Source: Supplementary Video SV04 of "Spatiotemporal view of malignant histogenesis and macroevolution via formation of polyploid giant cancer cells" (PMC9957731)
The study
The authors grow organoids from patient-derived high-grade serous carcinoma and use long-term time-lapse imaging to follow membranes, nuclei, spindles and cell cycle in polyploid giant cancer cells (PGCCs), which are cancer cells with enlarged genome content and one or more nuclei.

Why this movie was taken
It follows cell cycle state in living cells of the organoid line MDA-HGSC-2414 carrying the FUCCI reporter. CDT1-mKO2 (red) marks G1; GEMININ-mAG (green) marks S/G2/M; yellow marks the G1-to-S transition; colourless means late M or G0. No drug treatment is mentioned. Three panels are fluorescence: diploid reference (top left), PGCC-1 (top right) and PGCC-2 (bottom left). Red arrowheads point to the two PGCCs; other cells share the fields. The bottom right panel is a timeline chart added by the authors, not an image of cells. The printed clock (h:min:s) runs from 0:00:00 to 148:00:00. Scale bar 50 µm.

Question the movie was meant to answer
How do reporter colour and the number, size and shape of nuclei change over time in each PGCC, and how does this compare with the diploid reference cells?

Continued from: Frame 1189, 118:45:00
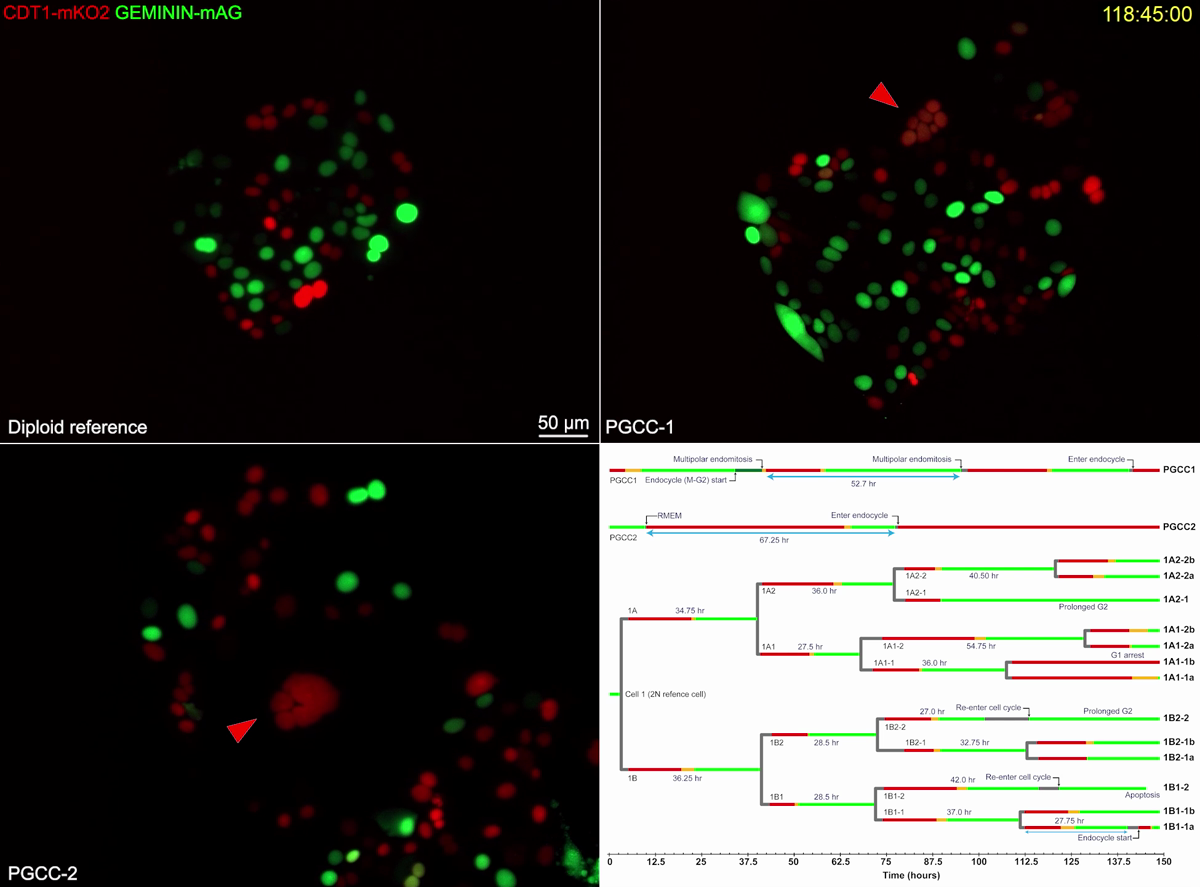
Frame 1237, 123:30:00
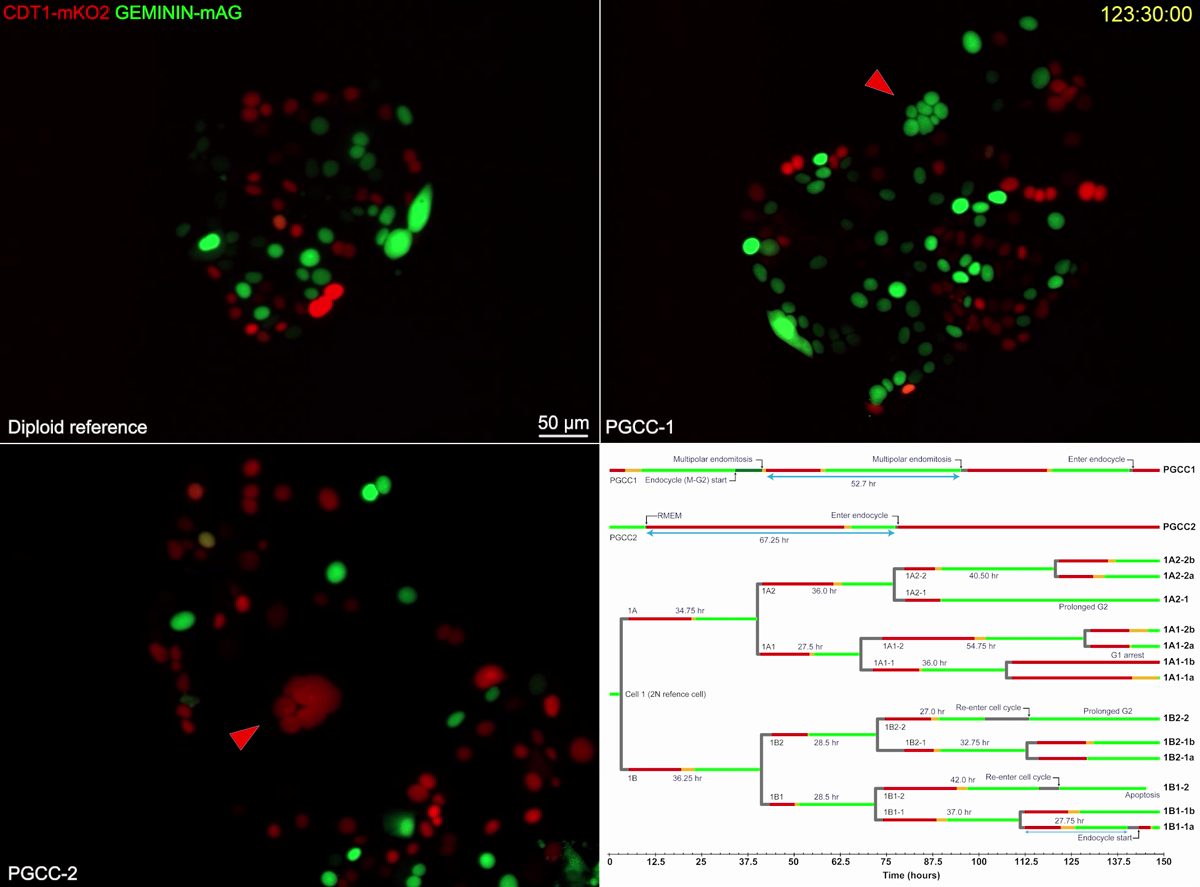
PGCC-1 completes its switch into S phase, so a second failed division has not ended its cycling. Its seven nuclei, one clearly smaller than the rest, carry both reporters at 119:30, are geminin-dominated by 120:15–121:00 and then brighten together. This synchrony again fits shared cytoplasmic control, and each nucleus stays distinct. PGCC-2, about 45 h into G1, keeps CDT1-rich nuclei without detectable geminin.

Two large cells at the diploid organoid's margin release geminin within 45 min of each other, at 119:30 and 120:15. Both still hold it at 123:30, now with elongated bodies. They may be delayed in mitosis. Beside PGCC-1, the spindle-shaped cell has kept diffuse geminin for about 10 h without rounding fully, with a brighter, nucleus-like centre, so nuclear envelope rupture in interphase becomes a serious alternative to mitotic delay. By contrast, its marginal neighbour clears geminin by about 122:00, and a cell near PGCC-2 spreads and clears it within about 2 h, as expected when APC/C activates; daughters remain unidentified. Another PGCC-2 neighbour gains both reporters, entering S phase.

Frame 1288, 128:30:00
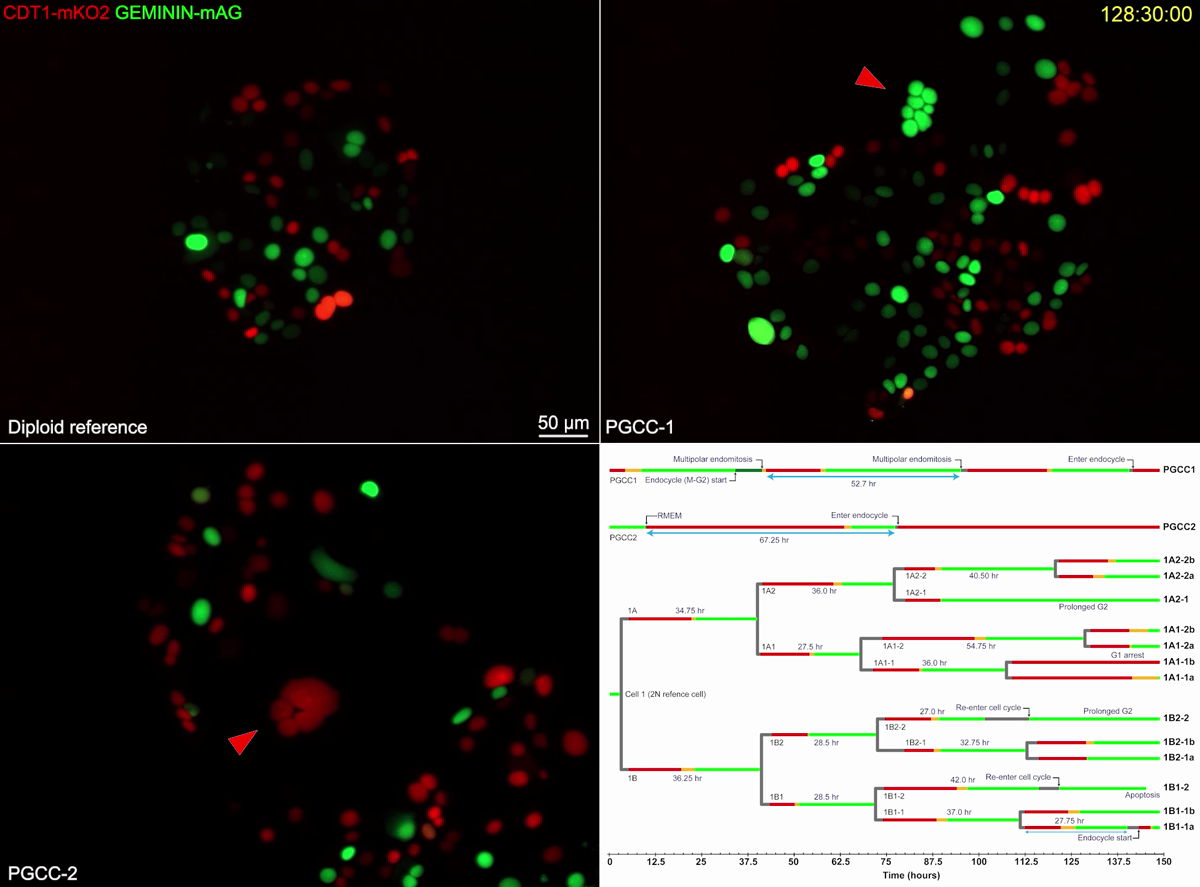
PGCC-1 continues through S/G2/M as APC/C stays low. GEMININ-mAG brightens in step across its seven nuclei, now about 9 h after both reporters overlapped. The nuclei stay sharply separate, so none of their envelopes has visibly broken down. PGCC-2 keeps its large nucleus and two round ones rich in CDT1, about 50 h after CDT1 returned. This outlasts the roughly 45 h before its earlier S-phase entry began, so its second G1 is not shortened and may be an arrest.

The diploid organoid's two large marginal cells clear geminin at different times: one by about 124:30, the other, after rounding up, between 126:45 and 127:45. Both fit delayed mitosis ending in APC/C activation; daughters are unidentified. PGCC-1's spindle-shaped neighbour becomes a compact oval by 126:15 but keeps geminin about 15 h after the leak began. This favours prolonged mitosis, although nuclear repair with geminin re-import remains possible. Near PGCC-2, another cell spreads geminin by 126:15, probably entering mitosis, and a dual-reporter neighbour becomes geminin-dominated, completing S-phase entry.

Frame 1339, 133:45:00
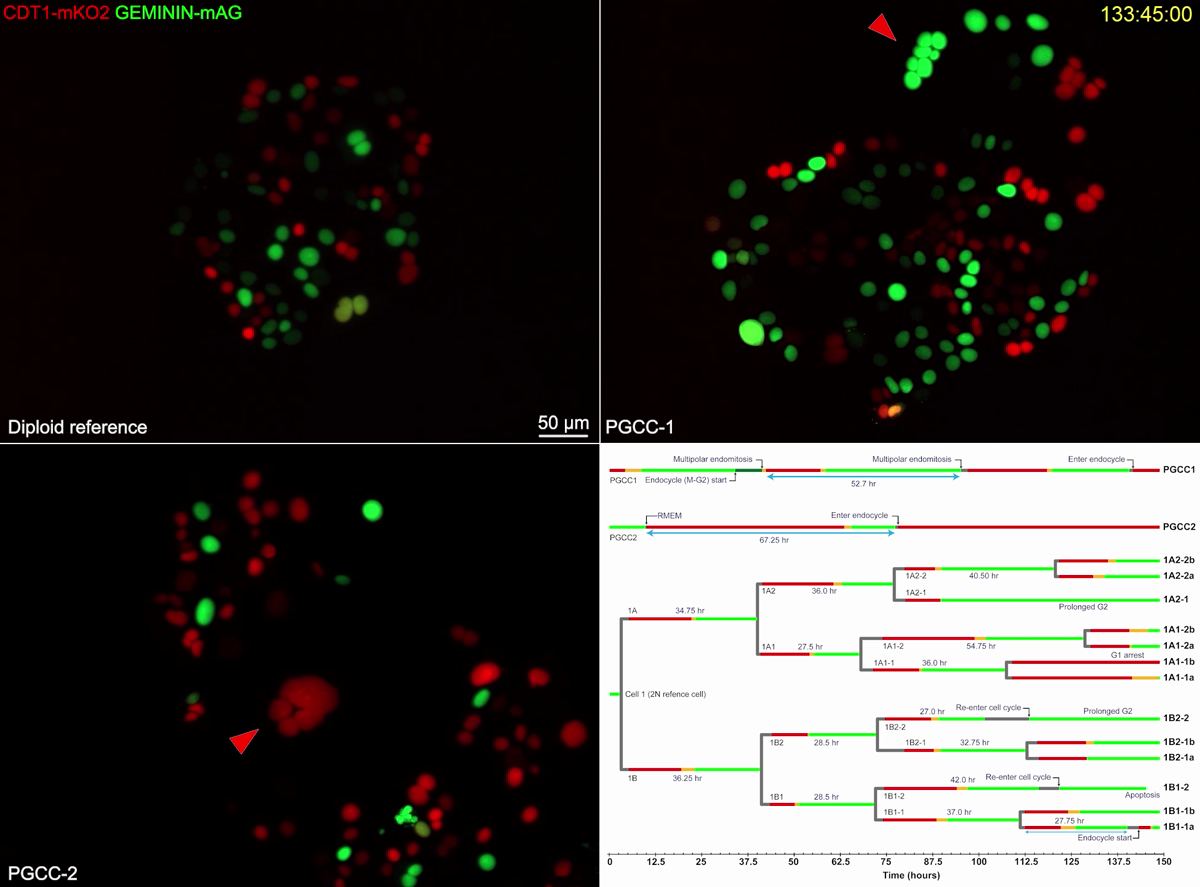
PGCC-1 keeps APC/C activity low and stays in S/G2/M, now about 14 h after its CDT1-to-geminin switch. Its seven nuclei remain sharply bounded and GEMININ-mAG-rich as their cluster stretches into a slanted column, so they are rearranging without visible envelope breakdown. PGCC-2's nuclei stay CDT1-rich, about 56 h into this G1, which strengthens the case for arrest without proving it.

At the diploid organoid's lower edge, two or three touching CDT1-high nuclei gain geminin together and carry both reporters by 133:45. They enter S phase as a multinucleate cell or synchronous sisters. A marginal cell that entered S phase at about 107:00–114:00 spreads geminin by 129:30 and clears it by 132:00, and small CDT1-positive bodies occupy its site by 133:45, so it has passed from one G1 to the next.

Near PGCC-2, the elongated geminin-filled cell clears its reporter by 133:45, at least 6 h after spreading. Another cell, which had held geminin in both nucleus and cytoplasm for about 18 h, shrinks into bright fragments from 130:00–130:30, probably dying; whether it was arrested in mitosis or had a leaky interphase nucleus is unclear. PGCC-1's oval neighbour still retains geminin 20 h after leakage began, so mitotic exit remains unproven.

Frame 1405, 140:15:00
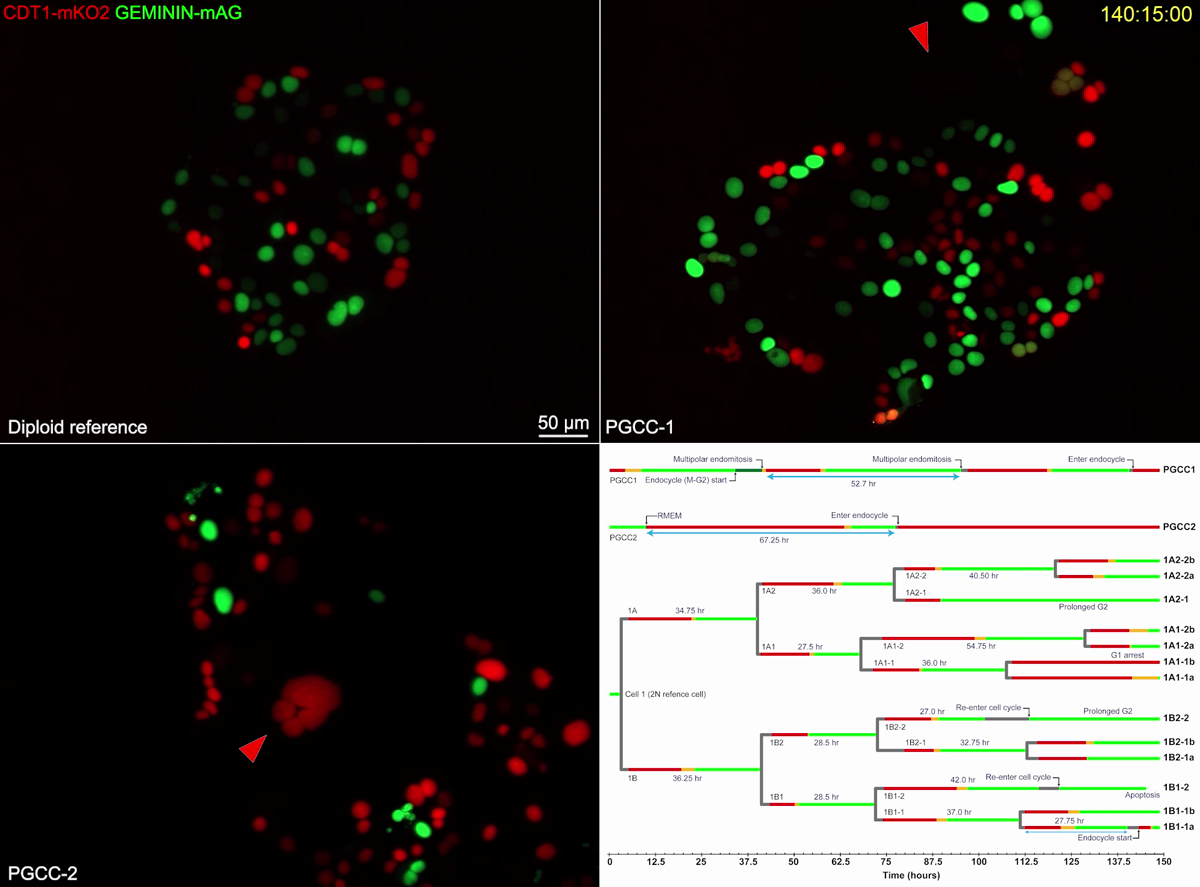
PGCC-1 leaves S/G2/M without visible mitosis, unlike its two endomitoses, which fits an endocycle. Its nuclei pack together while still GEMININ-mAG-rich at 137:00, then dim over about 2 h, two at one side slightly ahead. Seven outlines are still distinct at 138:15–139:00 and undetectable by 139:45. Geminin never floods the cell, so APC/C probably cleared it inside intact nuclei, about 18 h after S-phase entry. Neighbouring nuclei stay bright, but CDT1-mKO2 has not clearly returned, so survival is unconfirmed. The authors mark "Enter endocycle" near here.

PGCC-1's oval neighbour finally exits about 24 h after leakage began. It deforms at 137:45, has lost geminin by 138:00 and, by 138:45, holds CDT1 in a cluster of many small round bodies. Several importing nuclei suggest mitotic slippage into micronuclei, though death is not excluded.

PGCC-2's nuclei stay CDT1-rich, about 62 h into G1. In its organoid, a geminin-rich cell fragments by 135:45, probably dying. The diploid organoid's dual-reporter group becomes geminin-dominated together, completing S-phase entry.

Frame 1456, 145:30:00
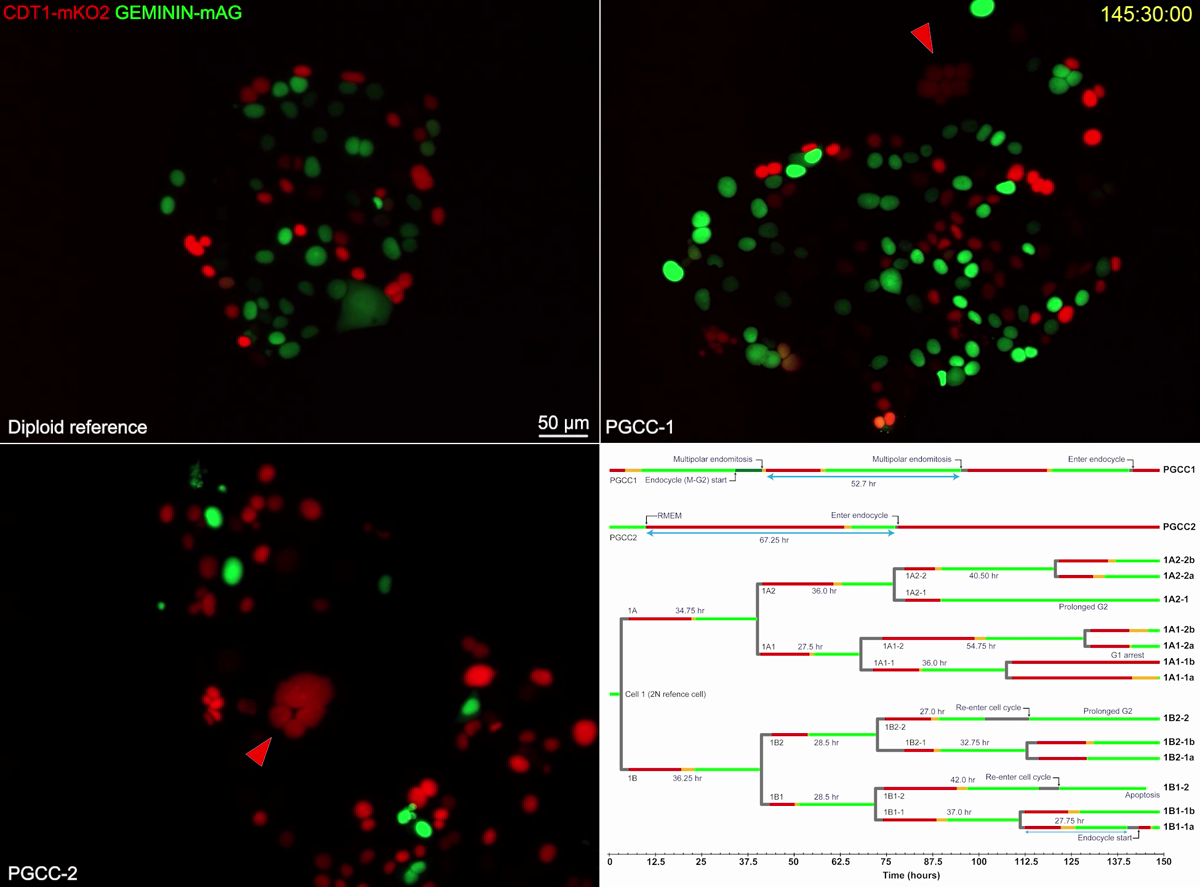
PGCC-1 re-enters G1 undivided, which supports the endocycle reading and makes death unlikely. CDT1-mKO2 is just detectable by about 141:00, some 1.5 h after geminin cleared, and by 145:30 shows a tight cluster nearly 60 µm across. It still contains seven nuclei. Both endomitoses raised its nuclear count (two to three, then about seven), whereas this exit left it unchanged, as expected if envelopes stayed closed and no spindle redistributed chromosomes. The cluster now covers about 1,650 µm², against about 1,200 µm² in its previous G1, as replication without division would give, though flattening could contribute.

PGCC-1's former oval neighbour keeps its many small CDT1-rich bodies, which favours a surviving, micronucleated cell. PGCC-2's nuclei stay CDT1-rich, about 67 h into G1, so arrest becomes more likely. Beside it, a chain of small CDT1-rich nuclei gathers into a compact group, possibly another multinucleate cell.

At the diploid organoid's margin, the touching nuclei that entered S phase near 133:45 give way between 144:30 and 145:30 to one angular, geminin-filled area about 55 µm wide. They probably share one cytoplasm and are losing their envelopes at mitotic entry, so this organoid is not purely mononucleate. Dual-reporter neighbours of PGCC-1 become geminin-dominated, completing S-phase entry.

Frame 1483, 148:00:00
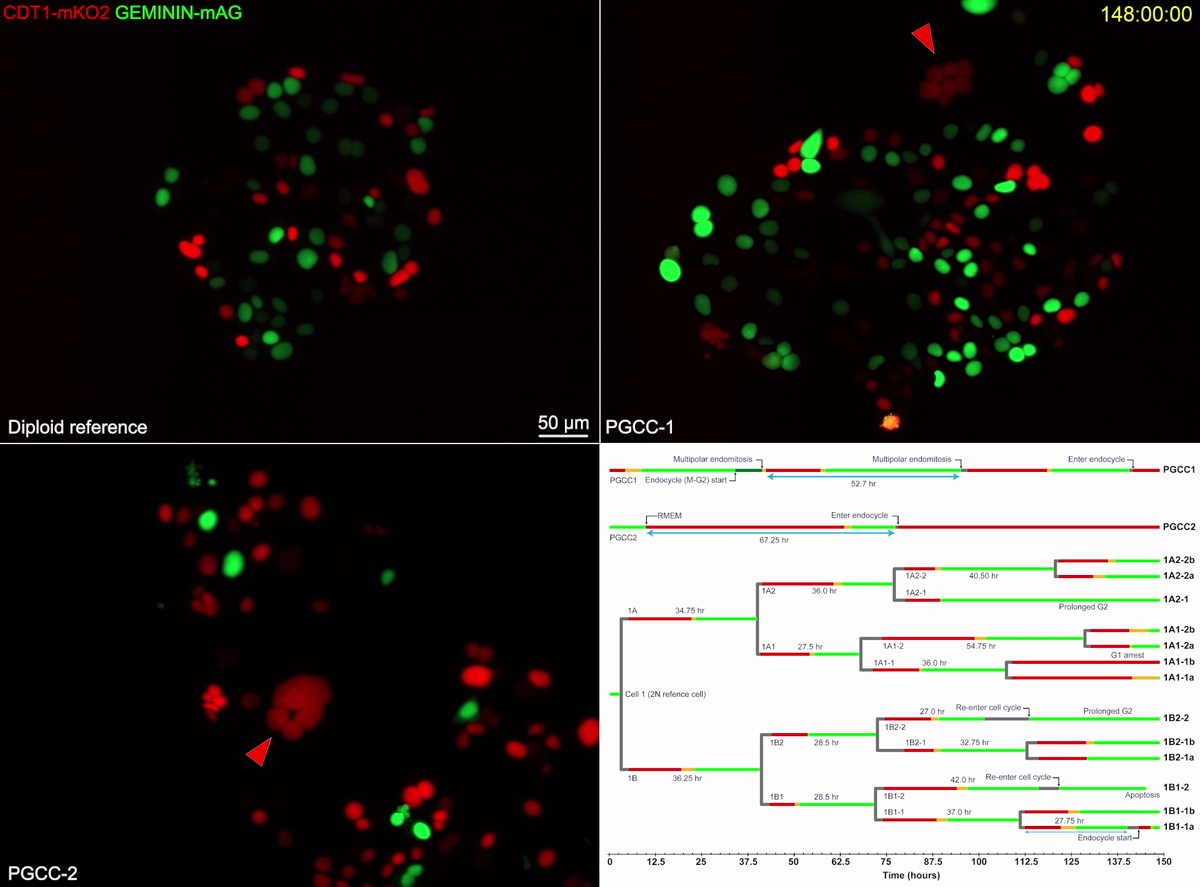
Both PGCCs finish the movie undivided in G1. PGCC-1's CDT1-mKO2 cluster still contains seven nuclei, with no new geminin, while PGCC-2 keeps its large curved nucleus and two round ones about 70 h into this G1; later re-entry cannot be excluded. PGCC-1 raised its nuclear count through endomitoses and kept it through its last endocycle, whereas PGCC-2 kept its arrangement and enlarged it, from about 1,100 µm² at 18:30 to 2,600 µm². By contrast, the authors' chart shows the diploid lineage mostly dividing every 27–55 h. It is not uniform, however: some late descendants show prolonged G2, G1 arrest, apoptosis, transient loss of geminin or an endocycle.

The diploid organoid's large mitotic cell loses geminin between 146:00 and 146:30, and faint CDT1-positive small nuclei occupy its site by 148:00, so it may also have failed to divide.

Near PGCC-1, a touching geminin-rich pair becomes one faint, elongated spread by 147:15, probably a binucleate cell losing its nuclear envelopes. A marginal cell leaks geminin by 146:00 while its partner stays nuclear. Two dual-reporter nuclei become one rough mass, probably dying.

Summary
In these carcinoma cells, destruction of CDT1 and geminin reports cell cycle phase even when division is skipped. PGCC-1 began in G1 with two nuclei and entered S phase by about 12 h. Its geminin fell by 33:45 while a trace of CDT1 returned, then recovered, as in a brief G1-like state. At 40:00 and 92:15 geminin flooded the whole cell, as expected when nuclear envelopes break down, and vanished within about 1–2 h. CDT1 returned first in two separated groups that then drew together, giving three nuclei, then about seven, probably through multipolar endomitosis. Its last S/G2/M (about 120–139 h) ended with geminin fading inside the nuclei and CDT1 returning by about 141 h, which fits an endocycle.

PGCC-2 spread geminin at 8:15 and returned to G1 with one large curved nucleus and two smaller round ones. It entered S phase at 57–65 h, lost geminin in place by 76:30, regained CDT1 from about 78 h and stayed in G1 to the end. The nuclei within each PGCC switched together, probably sharing cytoplasmic regulators. The diploid organoid gained many small nuclei in mixed phases.

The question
The movie answers it largely. PGCC-1 went from two nuclei (0:00:00) to three (72:30:00) to about seven unequal, rounded ones (123:30:00), a count kept at 148:00:00; their G1 area grew from about 190 to 1,640 µm². PGCC-2 turned three large lobes or nuclei (0:00:00) into a large curved nucleus plus two round ones, kept through geminin-positive (72:30:00) and CDT1-positive (99:15:00, 148:00:00) phases while nuclear area rose from about 1,100 to 2,600 µm². Flattening may add to these areas. Spindles, membranes and DNA are unmarked, so "endomitosis" and "endocycle" are inferred. Diploid nuclei stayed mostly small while multiplying, but single divisions were not resolved. Repeated division, roughly every 27–55 h, comes from the authors' chart, which also shows late arrests, one apoptosis and one endocycle.

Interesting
1. G1 lengthened with successive undivided cycles: about 15 then 24 h in PGCC-1, and about 45 then at least 70 h in PGCC-2. Extra genomes or centrosomes may activate p21 or Hippo signalling. Confidence is low with two cells; a p21 or CDK2 activity reporter and longer filming would test it.

2. A neighbour of PGCC-1 held diffuse geminin for about 24 h (113:30 to 138:00), then kept CDT1 in many small round bodies for the remaining 10 h. Mitotic arrest with slippage into micronuclei fits best, though the early leak could be interphase nuclear rupture; labelled histone and lamin, plus checkpoint (MPS1) inhibition, would separate them.

3. In the diploid organoid, touching nuclei entered S phase together (133:45), became one geminin-filled cell (144:30–145:30) and left small CDT1-positive nuclei at the site by 148:00. New multinucleate cells may arise in untreated diploid organoids. Shared cytoplasm is likely and failed division possible; membrane and DNA labels with lineage tracing would show whether they come from fusion or failed cytokinesis.

